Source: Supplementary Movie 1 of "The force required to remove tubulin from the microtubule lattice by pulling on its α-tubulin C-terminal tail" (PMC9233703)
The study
The authors work with purified proteins, not cells. They attach DNA handles to the C-terminal tail of α-tubulin (bovine brain) built into microtubules, pull on the handles with an optical tweezer or with kinesin-1 motors, and ask how tubulin in the microtubule wall responds to force.

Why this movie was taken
It is an example from the motor-pulling assay. GDP-microtubules with GMPCPP-tubulin caps are fixed to the glass. A 3.8 kb DNA linker joins a tubulin subunit at one end to biotinylated kinesin-1 (truncated rat Kif5C, one to three motors via neutravidin) at the other; ATP is present. Green is SYTOX Green, which stains the DNA and binds more strongly when DNA is under tension. Microtubule and motors are not shown in this channel; the microtubule probably runs along the long side of the frame (not labelled). Single panel, TIRF microscopy, 28 °C, 0.5 s per frame; the printed clock runs from 00:00 to 01:02 (read as min:s). Scale bar 1 µm. The kinesin concentration for this movie is not stated.

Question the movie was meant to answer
How do the shape, length, brightness and position of the DNA change over time when kinesin can pull on it?

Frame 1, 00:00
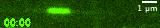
The system is a molecular tug-of-war on a single microtubule. One end of a 3.8 kb DNA linker is bonded to the C-terminal tail of an α-tubulin in the wall, and the other end carries one to three kinesin-1 motors. Kinesin-1 uses ATP to walk in 8 nm steps toward the microtubule plus end, and in other work a single motor stalls at roughly 5–7 pN. Here it must pull against a subunit held only by non-covalent contacts with its neighbours in a GDP lattice, while the glass fixes the microtubule. The experiment asks which gives way first: the motor's grip, the attachment or the tubulin's place in the wall.

The linker is already taut. Relaxed DNA of this length would coil into a compact, mobile blob, but SYTOX Green shows a straight, evenly bright rod about 1.6 µm long including optical blur. That is close to the roughly 1.3 µm contour length of 3.8 kb, which intercalated dye can lengthen slightly. Kinesin has therefore probably walked out the slack before recording began and is now pulling against stretched DNA, with the tubulin feeling the same force. A single frame cannot show which end is the motor, how close the motor is to stall, or exclude DNA held stretched by a passive attachment.

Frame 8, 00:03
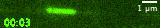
Kinesin is still walking and stretching an already taut linker. One end of the DNA advances about 0.4 µm while the other stays within frame-to-frame jitter until the last frame, and the rod lengthens from about 1.6 to 1.8–1.9 µm. The advancing end is therefore probably the motor, heading for the plus end, and the stationary end the tubulin, still holding its place in the wall.

Most of the advance comes in the first second, at roughly 0.2–0.3 µm/s, and then it slows to well under 0.1 µm/s. Unloaded kinesin-1 typically moves at 0.6–0.8 µm/s, so this fits a motor working against rising tension. Even allowing for blur, the DNA now exceeds its normal contour length. Total SYTOX Green rises by about a fifth as the rod lengthens, so tension is probably drawing in more dye, whose intercalation lengthens the helix and lets the motor step further; saturation hides some of the rise.

In the last frame the rod turns thinner and dimmer along its middle, while extra DNA appears around the stationary end. The linker has probably let go at the motor end during this exposure, so one image blends stretched and recoiled DNA, and its full apparent length should not be read as further stretching.

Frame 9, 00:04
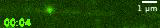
The tension has collapsed: the DNA has let go at one end and recoiled to the other. Within half a second, the last trace of the 1.8–1.9 µm rod is gone and a compact spot remains at the former stationary end, probably the tubulin. A coil there fits kinesin losing its grip while the tubulin stays in the wall; had the tubulin come out first, the DNA should have gathered at the motor. Kinesin-1 does not walk backward at this speed, so this is elastic recoil after release, driven by the DNA's entropy.

The spot carries only about a fifth of the rod's total signal, and even its peak is no brighter than the rod, although the DNA is packed into less space. SYTOX Green has probably come off as tension fell, which fits other work where tension holds such dyes in DNA mainly by slowing their release (PMC4557362), though a coil fluctuating out of the evanescent field would also dim. A broken DNA or failed biotin link remains possible; renewed stretching to a similar length would argue for an intact linker still carrying its motor.

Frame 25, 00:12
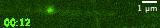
The linker stays slack and anchored, with no productive kinesin run for about eight seconds. The DNA remains a compact coil roughly 0.5 µm across including blur. Its small changes in shape and brightness do not build into a trend, so they probably reflect thermal fluctuation and noise.

The steady position supports the earlier reading that the motor let go while the tubulin held. Untethered DNA of this size would diffuse out of view within about a second. Had the tubulin come out with the motor still walking, unloaded kinesin would probably have carried the coil several micrometres by now. A motor stuck or blocked on the lattice could also hold it in place.

If kinesin is still attached to the DNA, the coil keeps it within a few hundred nanometres of the wall, where it could rebind. One renewed run would remove the slack in about two seconds, so either rebinding is slow, runs are too short to resolve, or the motor is inactive or lost.

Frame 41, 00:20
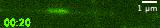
Kinesin has rebound the microtubule and is pulling the linker out again, so the motor was neither lost nor inactive. The run begins before the DNA visibly stretches. At about 00:14.5 the coil is suddenly drawn out 0.3–0.4 µm behind its anchor, opposite to the direction of the first pull. Its bright part then moves steadily forward, passes the anchor at about 00:16 and keeps going. A random fluctuation would not continue into such an even run, so kinesin probably landed on the minus-end side, within reach of the slack linker, and walked past its own anchor. The wait for rebinding was then about 10–11 s.

Beyond the anchor, one end of the DNA stays put, presumably the tubulin still in the wall, while the other advances to give a rod about 1.4 µm long. The DNA is first brightest at the leading side, probably slack carried with the motor, then spreads into a thinner, dimmer, more even line.

The motor moves at only about 0.25–0.3 µm/s throughout, including while it passes the anchor on a wholly slack linker. Load therefore cannot explain this speed, and my earlier attribution of similar slowness to tension is weakened. Limiting ATP or interfering motors are possible causes.

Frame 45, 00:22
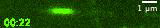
Kinesin has taken up the slack and is now loading the tubulin, which still holds. The anchored end stays put while the motor end advances another 0.3–0.4 µm, stretching the DNA to about 1.7 µm including blur. The motor end is then roughly 1.5 µm from the anchor, so in the last half second or so the linker has passed its normal 1.3 µm contour. There, DNA stiffens steeply, so each further 8 nm step should add much more force than before.

SYTOX Green supports this: the DNA begins to brighten steeply just as the motor passes about 1.3 µm from the anchor, and its total signal nearly trebles over the interval, mostly in the last second. Spreading the same dye along a longer rod should dim it, so more dye has probably bound under tension. Stretched DNA lying closer to the glass in the evanescent field could contribute, but the brightening along most of the rod fits tension better.

The motor still moves at roughly 0.2 µm/s without clearly slowing, which again suggests that something besides load limits its speed. Intercalation may also be lengthening the DNA, partly relieving the force and letting kinesin step on.

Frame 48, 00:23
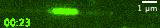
Kinesin keeps walking and has drawn the linker well past its normal length, while the tubulin still holds. The motor end advances another 0.3 µm in about 1.5 s and the anchored end stays put, giving a rod of about 2.0 µm including blur. This is at least as long as the 1.8–1.9 µm reached just before the first release, which argues for an intact linker and against broken DNA then.

Allowing for blur, the DNA is probably about a third beyond its 1.3 µm contour. In other work, overstretching bare DNA takes about 65 pN, far beyond one to three kinesins, whereas each intercalated dye of this kind lengthens DNA by about 0.34 nm (PMC4557362), so SYTOX Green intercalation is the likelier source of the extra length. The DNA supports this by becoming brighter than at the end of the first pull, and more even out to the motor end, although display saturation hides how much dye was added.

The motor still averages about 0.2 µm/s, so it is not stalled. My expectation of steeply rising force per step was probably too strong: lengthening DNA relieves part of the load.

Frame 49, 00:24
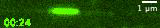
Kinesin is still drawing the linker to its greatest extension so far, and the tubulin keeps its place in the wall. The DNA stays a straight, bright rod of 2.0–2.05 µm including blur. It gains at most about 0.1 µm, close to frame-to-frame jitter, and neither end recoils.

At its earlier speed of about 0.2 µm/s, the motor would have covered about 0.1 µm in this half second, so steady walking is enough to explain the gain and there is no sign yet of a stall. The motor end is now 0.15–0.2 µm beyond where it was when the linker let go the first time, and SYTOX Green is about a fifth brighter in total than then. This is therefore probably the most heavily loaded state so far for both the motor's grip and the tubulin's lattice contacts, and the tubulin has survived more than in the first pull.

SYTOX Green remains strong along the DNA, consistent with sustained tension, but display saturation hides part of any further dye binding.

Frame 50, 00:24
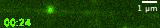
Kinesin has let go a second time, and the tubulin has again outlasted the pull. Between consecutive 0.5 s frames, the DNA collapses from a straight rod of about 2.0 µm to a coil about 0.5 µm across, sitting at the anchored end with nothing left at the motor end. Had the tubulin been pulled out, the DNA should instead have recoiled toward the advancing motor. As before, this is too fast for walking and fits passive entropic recoil.

SYTOX Green falls about fivefold even though the DNA is now packed more densely, so tension-bound dye has probably come off within half a second; movement of the coil out of the evanescent field may add to the dimming.

The DNA returned to the same anchor as before but let go at a greater extension, about 2.0 µm against 1.8–1.9 µm, and from a brighter, probably tenser state. The motor's grip has thus been the weaker link twice, but the two events do not share one threshold, as expected if release under load is a chance event. A failed biotin link or broken DNA remains possible this time; another extension would argue against it.

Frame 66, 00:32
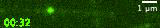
The linker is slack again and waiting: for about eight seconds kinesin makes no productive run, and the tubulin keeps the DNA anchored at the same place in the wall. The DNA stays a compact coil, roughly 0.5–0.6 µm across including blur. Its brightness and outline flicker, and it ends slightly brighter and rounder, but it was similarly bright about five seconds earlier, so this is probably coil motion and noise rather than new tension.

This resembles the slack period after the first release, which lasted about 10–11 s before kinesin landed and pulled again. A wait of several seconds is plausible for tethered rebinding: one motor confined within about 0.3 µm of its anchor has an effective concentration of only some 10–20 nM, and only part of that volume borders the microtubule.

The persistent anchor shows no delayed loss of the tubulin after two pulls. It cannot distinguish a motor waiting to rebind from one lost with a failed biotin link.

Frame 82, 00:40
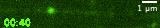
The linker is still slack: kinesin makes no productive run over these eight seconds, and the tubulin keeps its place in the wall. The DNA remains a compact coil about 0.5 µm across including blur. Its centre stays within jitter along the microtubule; it sits about 0.1 µm to one side from about 00:34 to 00:37 and then returns, which is not a run. SYTOX Green flickers slightly, with no lasting rise or elongation that would report tension.

The motor has now gone about 16 s without pulling, longer than the 10–11 s after the first release. That does not yet show it was lost: if rebinding is a random single-step event, waits should scatter widely around their mean, and only one earlier wait is available for comparison. Loss of the motor through a failed biotin link, or motor inactivation, becomes a little more likely as the wait lengthens.

The tubulin's persistence here is a weaker test than the pulls were, because a relaxed coil puts almost no force on its lattice contacts.

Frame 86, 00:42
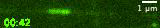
Kinesin has rebound and is pulling for a third time, while the tubulin still holds its place in the wall. After a wait of about 16–17 s, the DNA lengthens from its coil to a rod of about 1.5 µm including blur, in the same direction as before, and the anchored end stays put. This argues that the second release was also a lost grip, not broken DNA or a failed biotin link, unless a fresh motor has since joined the linker.

This run is faster: once under way, the motor end advances about 0.8 µm in 1.5 s, or 0.5–0.6 µm/s, near the speed of lightly loaded kinesin-1 and about twice that of the second pull. Limiting ATP, which I suggested for the slower second pull, is therefore unlikely; interfering motors or an obstacle on the lattice fit better.

The DNA first thins and dims as its slack is drawn out, then SYTOX Green brightens in the last half second, especially toward the motor, so tension is probably starting to rise near full contour length.

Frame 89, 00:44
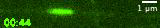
Kinesin has pulled the slack out and is now working against the stretched linker, while the tubulin holds. The motor end advances only 0.15–0.2 µm in about 1.5 s, bringing the DNA to 1.6–1.7 µm including blur, and the anchored end stays put. The motor's speed has thus dropped from 0.5–0.6 to about 0.1 µm/s as the DNA passes its normal contour length. Slowing there fits rising load, more clearly than in the second pull, where the speed hardly changed with extension.

SYTOX Green supports this: the DNA brightens by about 60% along most of its length, evenly over the first second, and then levels off. In the first half second it brightens with almost no lengthening, so tension probably rose first and drew in dye. Each intercalated dye lengthens the helix slightly, so a motor near stall may now creep forward partly as fast as dye binding relieves the load. Display saturation hides some of the later dye uptake, and a brief obstacle on the lattice could also slow the motor.

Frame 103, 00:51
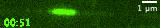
Kinesin is holding the linker near stall, and the tubulin keeps its place in the wall through the longest sustained pull so far. Over about 7 s, the motor end creeps forward only about 0.2 µm, slowly and fairly evenly, or about 0.03 µm/s. The DNA remains a straight rod of about 1.75 µm including blur, with its anchored end in place.

This long creep supports the earlier reading that load slowed the motor, because a brief obstacle would not explain it. SYTOX Green rises by about a fifth until about 00:50 and then levels off, so tension is probably maintained while slow dye binding lengthens the DNA slightly. The gain is along the middle and at the motor end; the anchored end stays dimmer. Tension should be the same along the linker, so that end probably sits farther from the glass or holds less dye.

In other work, kinesin-1 pulling on DNA nearly parallel to the microtubule stalls for about 3–5 s on average, longer than its unloaded runs (PMC13384492), so 7 s is possible for one motor. The DNA is shorter and dimmer than at the peak of the second pull, so nothing here requires more motors, although a motor stuck on the lattice would look similar. For the tubulin, time under force now adds to the test of its lattice contacts.

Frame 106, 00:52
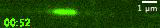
Kinesin is still holding the linker near stall, and neither its grip nor the tubulin's lattice contacts have visibly given way. Over about 1.5 s, the DNA remains a straight rod of 1.7–1.8 µm including blur. Its ends shift by about 0.1 µm or less and the anchored end fades to a thinner taper, but faint DNA still reaches back to the same anchor. These changes therefore show neither a clear motor step forward nor a slipping anchor.

SYTOX Green stays strong along the rest of the rod, so the linker is probably still under tension, although saturation would hide a modest change. The pull has now lasted about 9–10 s since the DNA first brightened, far longer than the loaded part of the second pull. The rod is shorter and about a quarter dimmer in total than when the second grip failed, so the load is probably lower now. That lower load, together with chance detachment, can explain the longer hold without extra motors; a motor stuck on the lattice could too.

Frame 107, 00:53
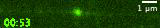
The stretched linkage has failed a third time, ending a hold of about 10 s, but this time at the other end: the tubulin anchor has probably been lost. Between consecutive 0.5 s frames, the DNA collapses from a straight rod of about 1.75 µm to a coil roughly 0.6 µm across. The coil's centre lies at or just beyond the former motor end, about 1.8–1.9 µm from the anchor to which the DNA recoiled after the first two releases, and nothing remains there. The recoil toward the motor fits kinesin keeping its grip while the DNA's far end came free, and it is again too fast for walking.

The tubulin may have been pulled out of the wall, but a broken DNA–tail bond, or DNA cut near the anchor, would look the same. DNA wholly free of both ends would diffuse away, whereas a coil that moves steadily onward would show that kinesin still holds it.

SYTOX Green drops to less than a third despite denser packing, probably because tension-bound dye has come off, though coil motion out of the evanescent field may contribute.

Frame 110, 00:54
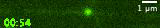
Kinesin is now carrying the slack DNA along the microtubule, which supports loss of the tubulin end. The whole coil moves about 0.7 µm in 1.5 s, one way at every step, and stays roughly 0.5–0.6 µm across. In the earlier pulls one end stayed put while the DNA lengthened; here nothing remains at the old position. The third failure was therefore probably at the tubulin end, with the DNA recoiling to a motor that kept its grip.

The average speed, about 0.45–0.5 µm/s, fits lightly loaded kinesin. SYTOX Green stays modest on the compact coil, consistent with no tension. Free DNA would diffuse away, and random sliding would probably reverse.

The long hold may therefore have given the tubulin's lattice contacts time to fail, whereas the first two releases still look like lost motor grip. Tubulin itself is not visible, so a broken DNA–tail bond, or DNA cut near the anchor, could look the same. Continued travel in this direction would strengthen the transport reading.

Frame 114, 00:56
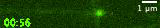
Kinesin keeps carrying the DNA along the microtubule, the continued travel needed to strengthen the transport reading. The coil advances about 0.7–0.8 µm in 2 s, forward at every step, for about 1.4–1.5 µm in total since the anchor was lost. Such one-way progress is hard to explain by random sliding, and nothing stays behind at the old anchor. This strengthens the view that the third failure was at the tubulin end.

The motor averages about 0.35–0.4 µm/s, slower than its 0.5–0.6 µm/s at the start of the third pull. Viscous drag on so small a coil is only a few thousandths of a piconewton, so cargo load cannot explain this; interfering motors or obstacles might. The DNA is also drawn out: a bright front leads and a faint tail trails, making it about 0.75 µm long. Here it passes a second faint line that crosses its path, possibly another microtubule, so the DNA's free end may be catching on it.

SYTOX Green stays modest, so any such pull is weak. The DNA may be towing the extracted tubulin, leaving a vacancy in the wall, but a broken DNA–tail bond would look the same.

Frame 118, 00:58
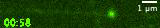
Kinesin is still carrying the relaxed DNA along the microtubule, with no sign of detaching. The coil's front advances another 0.75–0.8 µm in 2 s, forward in every frame, for about 2.2–2.3 µm since the anchor was lost. The faint tail is drawn in halfway through, at about 00:57, and the DNA returns to a compact coil about 0.5 µm across, as if its free end had been held briefly and then let go. The DNA now lies about 4 µm from the old anchor, twice the linker's greatest extension, with no strand reaching back. The connection there is almost certainly lost.

The average speed remains about 0.4 µm/s without a clear pause. Interference between motors remains a possible reason for the slow speed. In other work, single kinesin-1 runs average about 1 µm and only modestly more when the motor carries 3 kb of DNA (PMC13384492), so this longer run favours two or three motors, though one could occasionally go this far.

SYTOX Green varies only slightly, consistent with untensioned DNA. The frames still cannot show whether an extracted tubulin is travelling with it.

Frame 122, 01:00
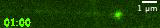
Kinesin is still carrying the slack DNA forward, but at about half its previous speed. The coil advances only 0.4–0.45 µm in 2 s, roughly 0.2 µm/s, compared with about 0.4 µm/s before. It goes slowest mid-interval and then partly recovers; it never stops or reverses, although single-step differences are close to jitter.

Linker tension cannot explain this slowing: the DNA stays about 0.5 µm across, trails no strand, and SYTOX Green shows no lasting rise. The place may matter. A very faint line lies along the DNA's path, probably the microtubule showing weakly, and it fades out about where the slowing begins. Kinesin may therefore be reaching a change near the plus end, such as the border of the GMPCPP cap. Motors on the same linker hindering each other, other kinesins crowding the track, or a lattice obstacle are also possible, and the line is too faint to identify.

The second pull ran at a similar speed, so its slowness need not have come from load either. The third pull's slowing remains better explained by load, because there the DNA was stretched and brightened.

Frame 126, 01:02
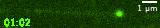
Kinesin's transport has almost stopped, but the motor end still holds on. The DNA coil advances less than 0.1 µm in 2 s, close to jitter, after about 2.7 µm of travel. It neither diffuses away nor slips back, so kinesin is probably paused on the microtubule. The slowing noted last time now looks like the approach to this halt. The coil rests roughly 0.4 µm beyond the place where the faint line along its path fades out, so a halt on the cap or at the plus end is plausible. A lattice obstacle or sticking to the glass could also cause it; the line is too faint to decide.

SYTOX Green brightens over the first 1.5 s as the coil becomes rounder, but the DNA does not lengthen, so this is not evidence of tension. The coil probably sits closer to the glass or fluctuates less.

Over the whole movie, the tubulin anchor probably outlasted two pulls and failed after the long third hold. Lattice extraction is the leading reading, but a broken DNA–tail bond remains possible.

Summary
Kinesin uses ATP to step along the microtubule, stretching a DNA linker and loading one α-tubulin, which is held in the wall by contacts with its neighbours. SYTOX Green reports tension by binding stretched DNA more strongly. The DNA started taut at about 1.6 µm, and kinesin stretched it to 1.8–1.9 µm by 00:03. By 00:04 it had recoiled to the tubulin end, so kinesin probably lost its grip. After 10–11 s, at about 00:14.5, kinesin seems to have landed behind the anchor and walked past it, pulling again in the same direction. The DNA brightened, reached 2.0 µm and recoiled to the same anchor at 00:24. A third pull began around 00:41, slowed as tension rose, and held at 1.7–1.8 µm until about 00:52.

At 00:53 the DNA collapsed to the opposite, motor end. Kinesin then carried the coil about 2.7 µm before nearly halting at 01:02. Tubulin extraction is the leading explanation, but tubulin itself is not visible.

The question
The movie answers this clearly for the DNA. It alternates between a dim, compact coil about 0.5 µm across and a straight rod of 1.6–2.0 µm, which brightens steeply once the motor is more than about 1.3 µm from the anchor, the DNA's contour length (00:22, 00:43). Two releases return it to the same place (00:04, 00:24; still there at 00:40). At 00:53 the coil instead lies about 1.8 µm from its 00:40 position, at the former motor end, and by 01:02 it is roughly 4.5 µm from the anchor, beyond the linker's reach.

The movie only partly answers what failed. The anchor was lost, but tubulin extraction, a broken DNA–tail bond and cut DNA would look alike.

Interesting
1. *Time under load.* The anchor survived two shorter stretches but failed after a hold of about 10 s, although the DNA was then shorter and about a quarter dimmer than at the second peak. Time under load, or weakening by repeated pulling, may therefore matter more than peak force. Confidence is low, with one failure. Test: measure anchor lifetimes at constant force with an optical tweezer, using fluorescent tubulin to confirm extraction.

2. *Variable speed and halt.* Kinesin started the third pull at 0.5–0.6 µm/s, but made the second at 0.2–0.3 µm/s even while its linker was slack, and later slowed from 0.4 µm/s to nearly zero without DNA tension. The last slowing began about where a very faint line along the path, possibly the microtubule, fades out, so the plus end or its cap is plausible there; motor interference or obstacles could explain the rest. The speed changes are fairly sure, the cause is not. Test: label the microtubule and cap, and compare counted single motors with groups.

3. *Stretch beyond contour length.* The DNA exceeded its 1.3 µm contour by about a third at most and crept about 0.2 µm longer during the hold, so dye intercalation probably relieves load. At 0.34 nm per dye (PMC4557362), a third would need roughly one dye per three base pairs. Confidence is moderate, limited by blur and saturation. Test: vary dye concentration, or use end-labelled DNA without dye.

